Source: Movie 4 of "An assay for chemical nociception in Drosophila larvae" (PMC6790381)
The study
The authors set up a behavioural test in which a small drop of acid is put on the outside of a freely crawling Drosophila larva, and use it to ask how larvae respond to chemicals touching the body surface and which neurons are involved.

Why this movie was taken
It is one of four example movies of the test (normal locomotion, water, 5% HCl, 9% HCl); this is the 9% HCl one. In the assay, a single mid-third-instar larva crawls on a polystyrene culture plate cover for about 10 s, then 1.5 µl of solution is pipetted onto its posterior end and its behaviour is watched for 10 s. Single view, ordinary light, no fluorescent marker. The genotype is not stated for this movie (w1118 is the study's control strain). No clock or scale bar is visible in the frames supplied; frame interval and scale are not given.

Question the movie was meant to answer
What does a larva do, if anything, when 9% HCl is applied to its posterior end, and how soon?

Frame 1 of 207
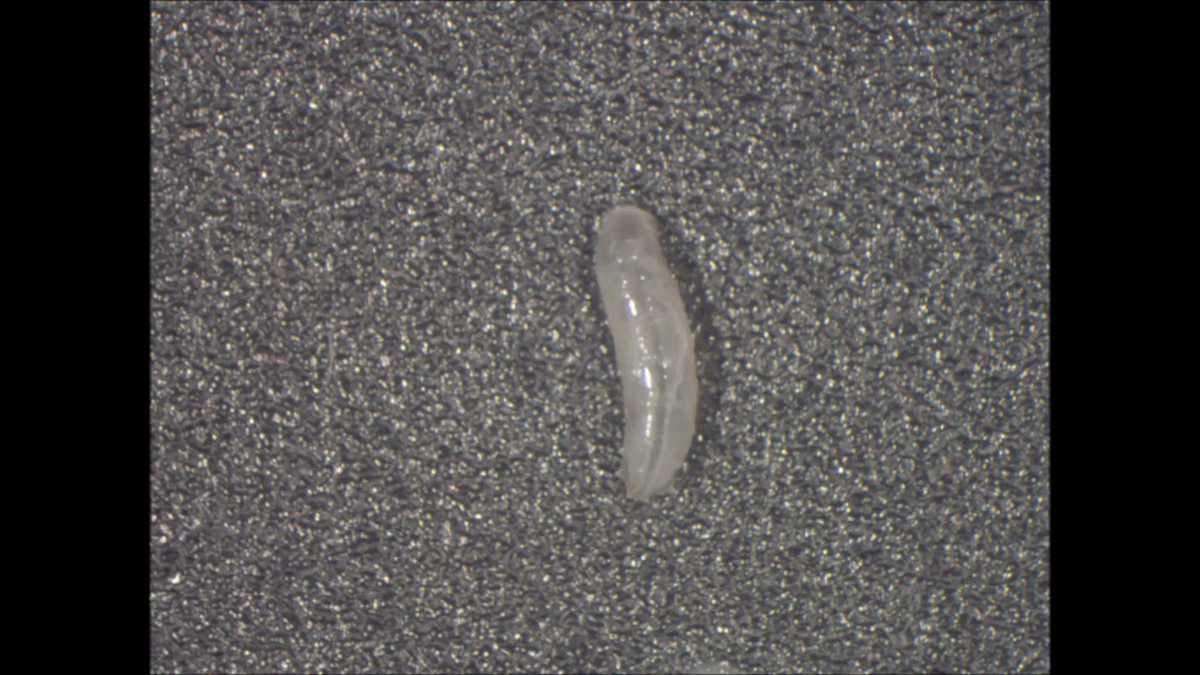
The animal is a mid-third-instar Drosophila larva, essentially a fluid-filled muscular tube, resting in its baseline state before any acid arrives. Its cuticle, secreted by a single-layered epidermis, is translucent enough to show pale lengthwise lines that are probably the dorsal tracheal trunks. They run toward one tapered end, which is therefore probably the tail with its posterior spiracles, although a single frame does not settle the polarity.

In normal crawling, motor circuits in the ventral nerve cord drive segmental muscles in waves from tail to head, using the pressurised body fluid as a skeleton. From other work, class IV dendritic arborization neurons tile the body wall beneath the cuticle, detect harmful heat and harsh touch, and recruit nerve-cord circuits that replace crawling with corkscrew-like rolling and then fast escape crawling. The assay asks whether strong acid on the posterior surface engages such an escape program, and how quickly. The acid, or damage it causes, must first reach sensory endings through the cuticle barrier.

Here the body is extended with only a gentle bend, no tight C-curve, and no drop is visible on it or nearby. The posture fits undisturbed crawling or a pause, but one still cannot show movement.

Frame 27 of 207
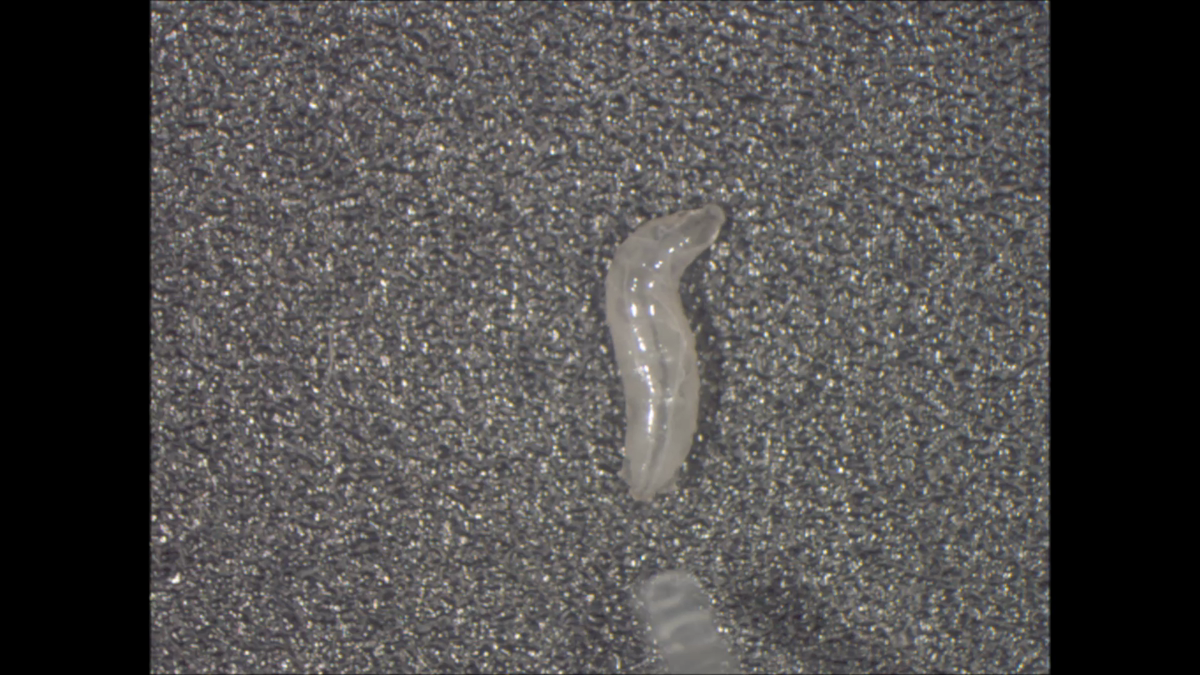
The larva is making a head cast, the exploratory sweep that interrupts forward crawling, and this settles its polarity: the swinging, tapering end is the head, and the end with the tracheal trunks is the tail. Muscles along one side of the thoracic and front abdominal segments probably contract more strongly than their partners. The front end bends early in the interval, then thins and lengthens sideways, probably as circumferential squeezing and body-fluid pressure push the head out.

The rear half stays planted and no tail-to-head wave displaces the body, so the animal is sampling its surroundings rather than advancing. From other work, such casts let head sense organs compare directions before a turn.

The pipette tip approaches behind the tail but is still separated from it, with no visible drop contact. This bend is therefore not an acid response. Air movement or vibration from the pipette could contribute, but spontaneous exploration is a sufficient explanation.

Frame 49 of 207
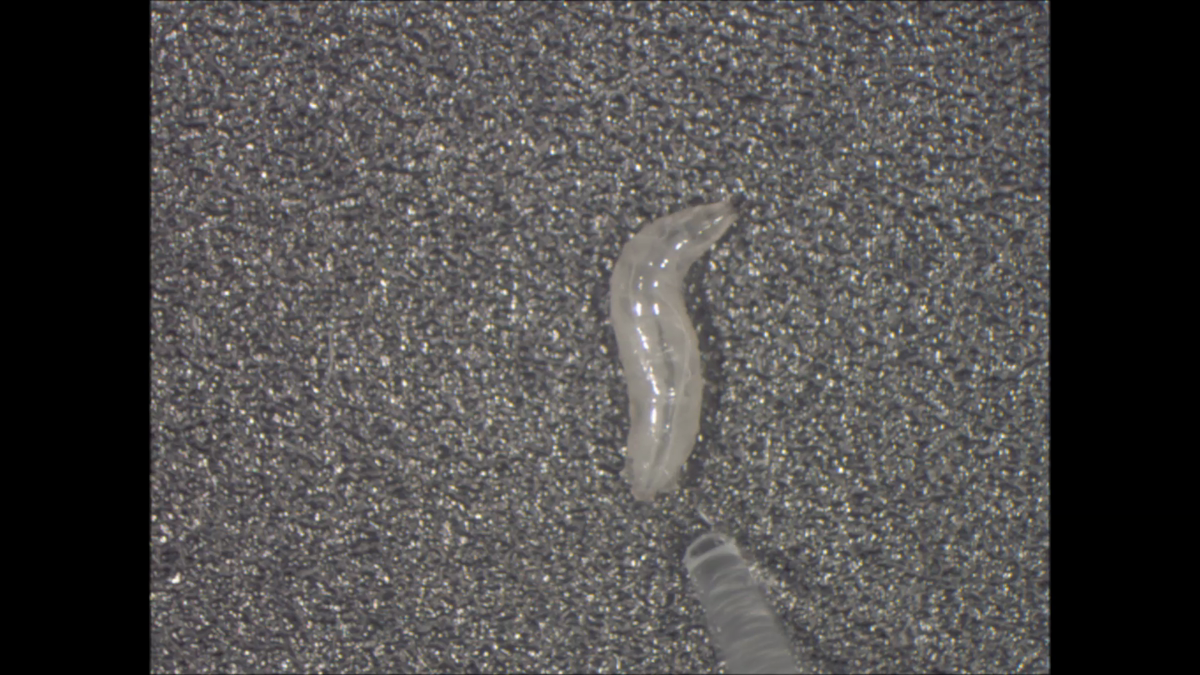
The larva is still in exploratory mode, holding the bend toward the same side while its head makes small extensions and retractions. The front segments lengthen early, draw back slightly, then reach out again. The narrowed head now ends in a dark point, probably the sclerotised mouth hooks, which supports the head-tail polarity assigned earlier. The tail stays planted and no crawling wave carries the body forward, so the nerve cord is probably sustaining an asymmetric contraction of the front body wall while the rear segments anchor it.

The pipette tip has come close behind the tail, and a fine bright streak lies in the gap at the end of the interval. It could be liquid starting to leave the tip, but no drop is seen wetting the cuticle. The absence of rolling, tail withdrawal or faster crawling therefore says nothing yet about acid sensitivity. It does show that the nearby tip alone has not triggered visible escape.

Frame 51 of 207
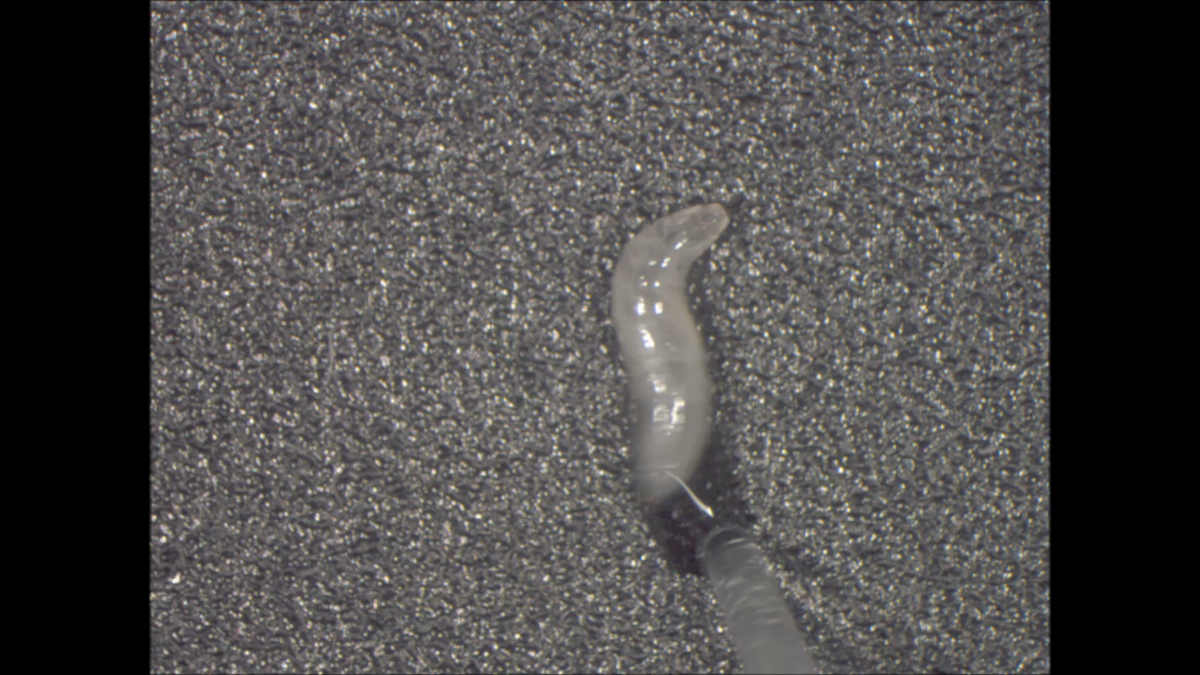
The acid has now reached the larva, which sets the stimulus onset between frames 49 and 51. Liquid bridges the pipette tip and the tail, darkening the plate around the last abdominal segments, with a bright curved reflection along its surface. The earlier streak therefore probably did mark liquid at the tip.

The larva has not visibly begun an escape. It keeps its bend, and its head draws in slightly and becomes blunter, within the range of its earlier small retractions, so this need not be a response to acid. The rear body shifts slightly sideways, perhaps pushed by the drop. The tracheal trunks fade there, but the liquid and motion blur could hide them, so this is not evidence of rolling.

Touch and cooling from the drop can excite body-wall mechanosensory and temperature-sensitive neurons almost at once. Acid must probably first cross the cuticle or enter through openings such as the spiracles, so some delay before nociceptors fire would be plausible.

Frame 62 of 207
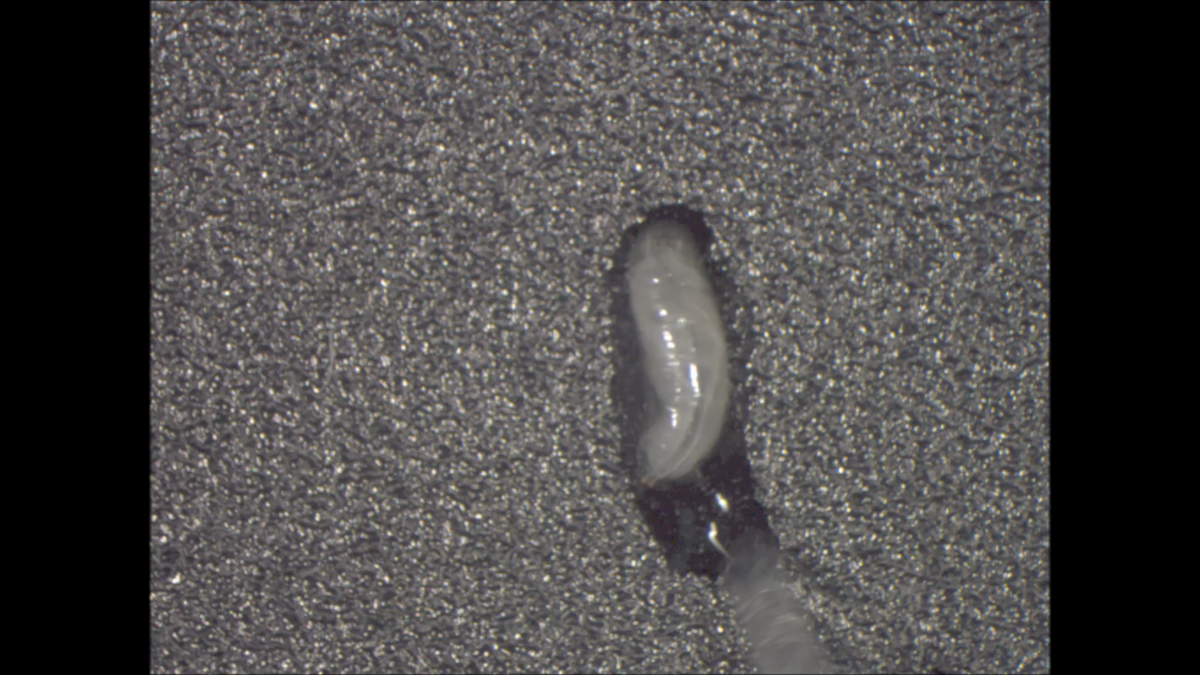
The larva has answered the drop with a whole-body withdrawal. The head cast collapses first: the head pulls in within a few frames of contact, and by frame 57 the front end is blunt and the body shorter, thicker and nearly straight. Longitudinal muscles on both sides of many segments are probably contracting together, replacing the one-sided contraction of the cast. From other work, such hunching also follows gentle touch, so wetting or cooling could explain it without acid nociception.

By the end, the trunk curves into a shallow C with the tail swung away from its earlier line, opposite to the head cast. The tracheal trunks, visible again, lie off to one side early, nearer the midline in the middle, then on the convex side, suggesting small twists about the long axis. This may be the start of rolling, but no full turn has occurred.

Liquid has meanwhile spread along both flanks to the head, so acid may now reach sensory neurons well beyond the tail.

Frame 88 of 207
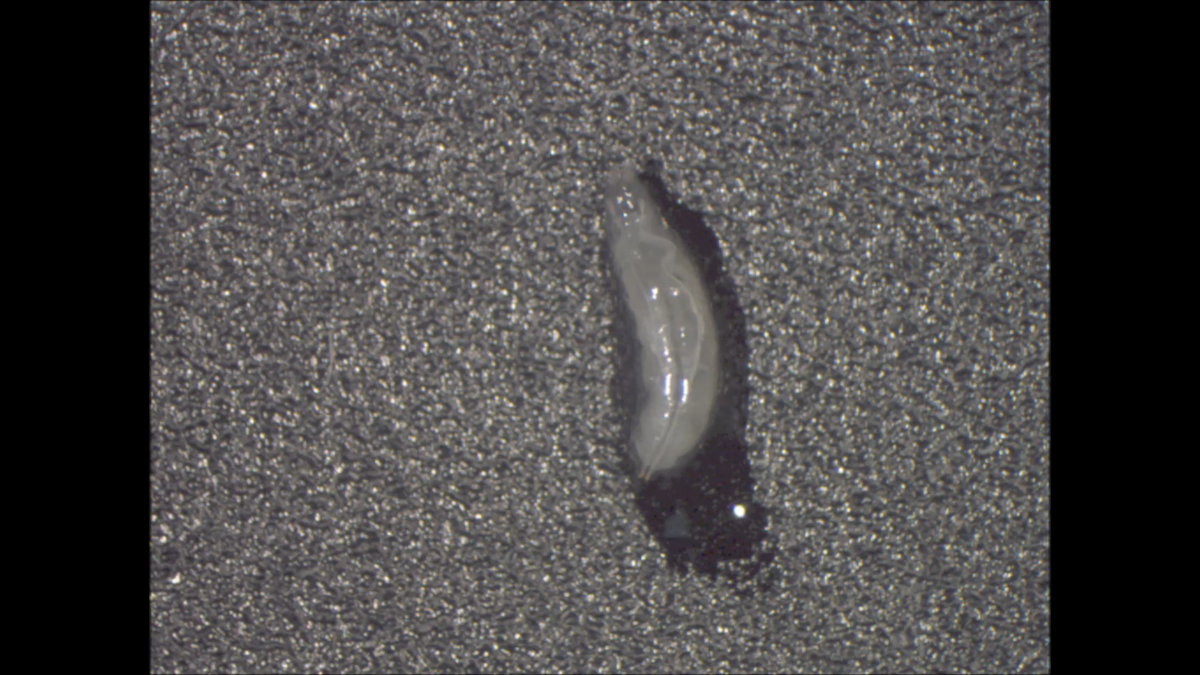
The larva does not roll in this interval. It holds the C-bend, deepening it slightly until about frame 70, then comes out of the hunch by pushing its head forward. Longitudinal muscles in the front segments are probably relaxing while circumferential muscles squeeze, so body fluid drives the head out. The blunt front already narrows to a small head by about frames 68 to 71, and by frame 88 the thin head reaches the edge of the liquid and the body is clearly longer, by about a quarter, and less bent.

The tracheal trunks drift from the convex flank back toward the midline, so the trunk is untwisting, dorsal side upward. This weakens my suggestion that the earlier twist was the start of a roll. The tail stays anchored in liquid, with no full crawling wave.

The pipette has gone by frame 66, so the sustained bend does not need its continued contact. The extension could begin an escape or resume exploration. Acid may still be penetrating the cuticle, so a delayed nociceptive response remains possible.

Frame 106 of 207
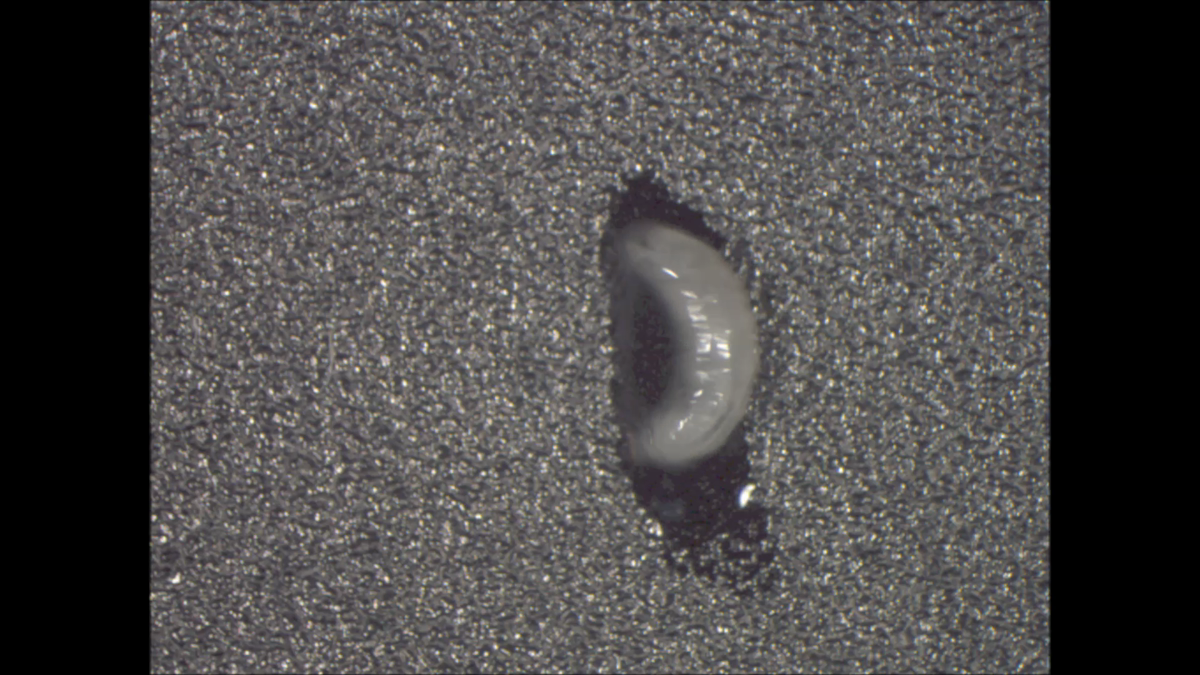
The larva has abruptly switched from near-stillness to a tight C-bend, the posture that precedes rolling in known nociceptive escape. Up to about frame 102 it stays extended and anchored, its head making only small movements. By frame 103 the head is pulling back and blurred by its speed, and by frame 106 head and tail have both swung toward the side that was already concave, bringing the two ends about a third closer. Longitudinal muscles along that flank are probably contracting strongly across most segments, far beyond the earlier hunch.

The body is probably also turning about its long axis. The tracheal trunks run near the dorsal midline until frame 102, but after the blurred swing fine lengthwise lines, probably the same tracheae, lie along the outer, convex flank of the rear body at frame 106. The dorsal surface has therefore probably moved toward the convex side. No full roll is visible yet.

The delay of about 50 frames after contact fits acid slowly reaching nociceptors better than touch or cooling, which would be expected to act at once. In other work, class IV neurons and Basin and Goro interneurons can each trigger rolling (PMC13615696); whether they do so here is a guess.

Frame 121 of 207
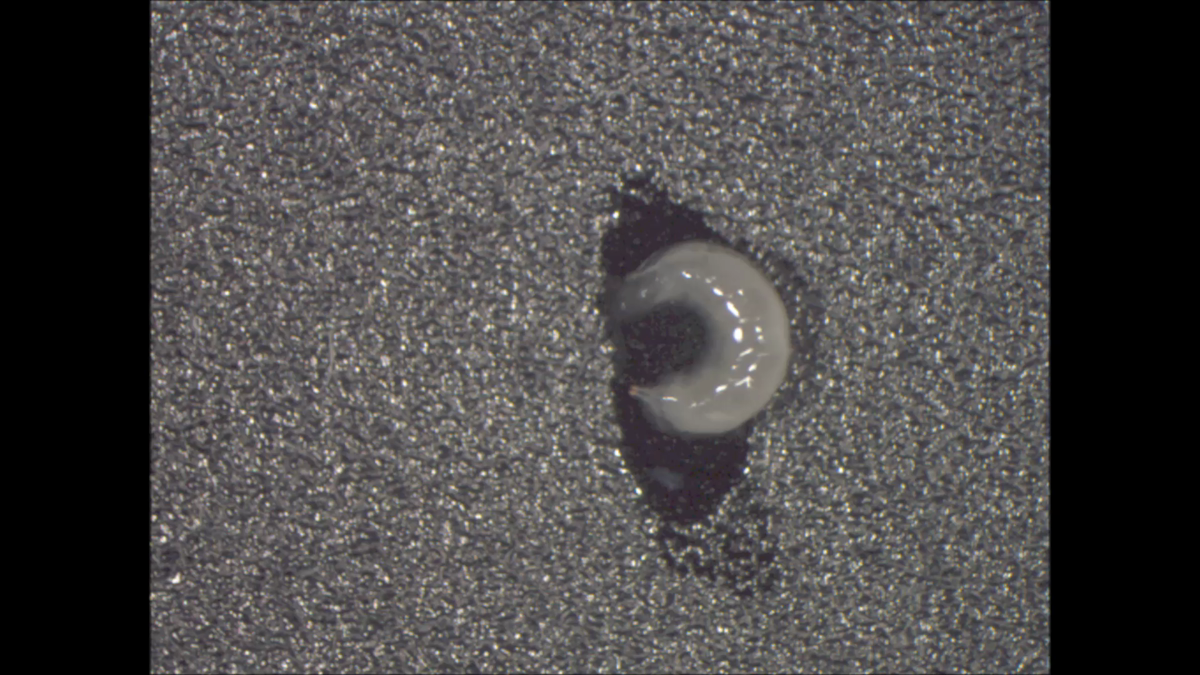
The larva tightens its C-bend into a horseshoe and holds it, so this is a sustained escape-type posture and not a brief flinch. Between frames 106 and 113 its two ends curl toward each other. The curvature then changes little, with small movements at the tips, so longitudinal muscles along the inner flank are probably staying contracted while those on the outer flank are stretched.

The larva is probably already rolling. From frame 107 to 112 a fine line, probably a tracheal trunk, runs along the upper surface from the front segments to the mid-body, while a pair of lines follows the outer flank of the rear. All are lost between frames 113 and 117, as expected if the dorsal surface passes over the convex side and underneath. A small brownish tip, probably the posterior spiracles, becomes clear at the tail. Glare could hide some of the lines, but their extent along most of the trunk makes tail twisting alone unlikely. The trunk also shifts toward its convex side by about 40% of its width, partly from the bending itself. No complete turn is visible yet.

In other work, a wave of muscle contraction travels around the circumference during rolling, with its peak in the inner curve of the C (PMC13615696). The posture and the moving dorsal landmarks here fit such a wave beginning.

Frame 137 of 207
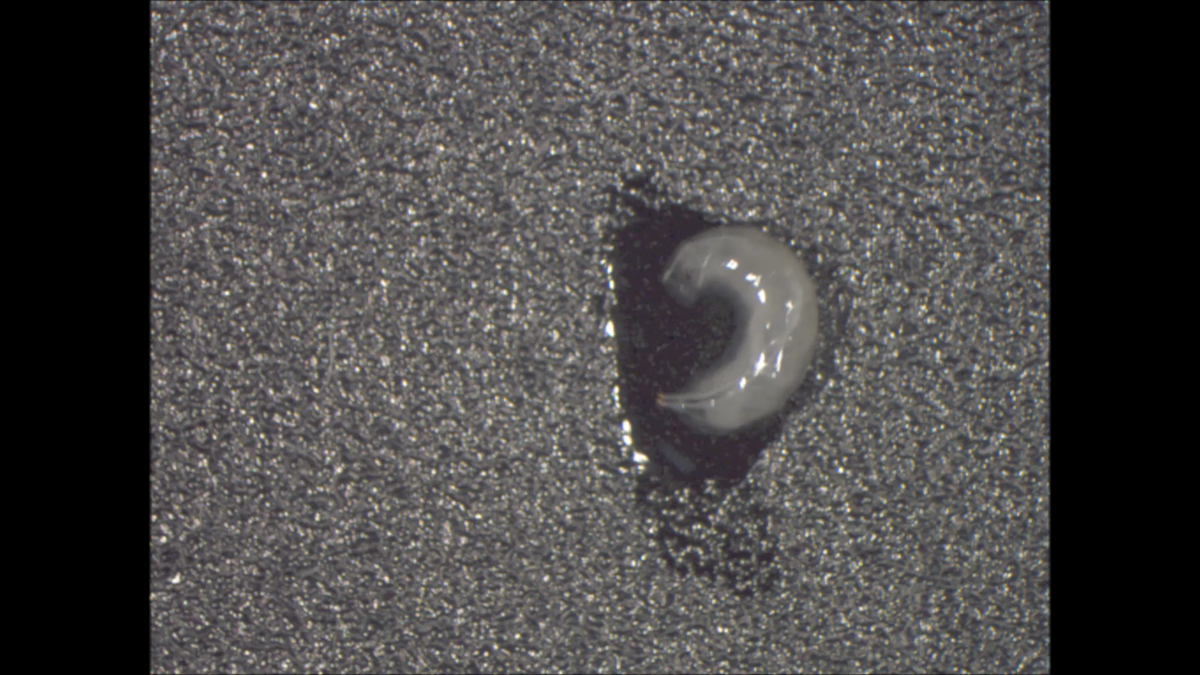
The larva continues to turn about its long axis while keeping its C-bend, so the response now looks like nociceptive rolling. The bend relaxes to a wide arc by about frame 130, then tightens again by frame 137, always concave on the same side. The tail tip alternates between narrow and broad as its brownish spiracles present at different angles.

Most telling, two tracheal lines emerge by frames 135 to 137 along the inner, concave side of the tail. They last lay on the outer flank before disappearing around frame 113. Rolling toward the convex side would carry the dorsal surface down, beneath the body and up the inner side, which is where it now reappears, and the trunk also shifts toward the convex side.

Muscle contraction is probably passing around the circumference. The sideways travel is under half a body width, far short of a no-slip full roll, so the larva may be slipping in the liquid; tail twisting could contribute, and the passage underneath cannot be watched directly.

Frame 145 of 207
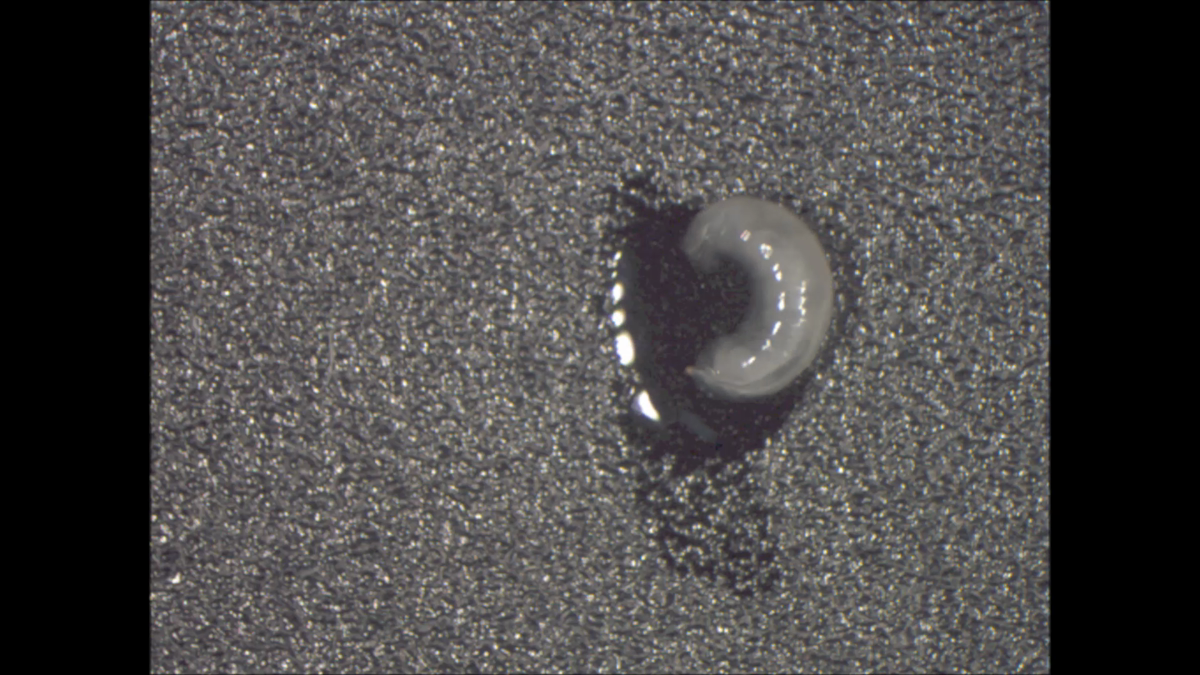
The larva is now visibly rolling. Its dorsal surface travels over the top of the body from the concave to the convex side while the C-bend persists. The paired tracheal lines near the tail lie on the inner side until about frame 138, run along the middle of the rear body around frame 140, and lie toward the outer flank from about frame 141 onward. The same lines lay on the outer flank at frames 107 to 112, so the larva has made about one full turn in roughly 34 frames, although the underside part was hidden.

The bend stays fixed relative to the plate as the body turns through it, so different longitudinal muscles must form the concave side in succession. This strongly supports a contraction passing around the circumference. The lines extend well forward of the tail tip, so tail twisting alone is unlikely, but the head's rotation is not traceable.

The body shifts by less than half its width, mostly headward and slightly toward the convex side, so it is probably slipping in the liquid, held partly by surface tension.

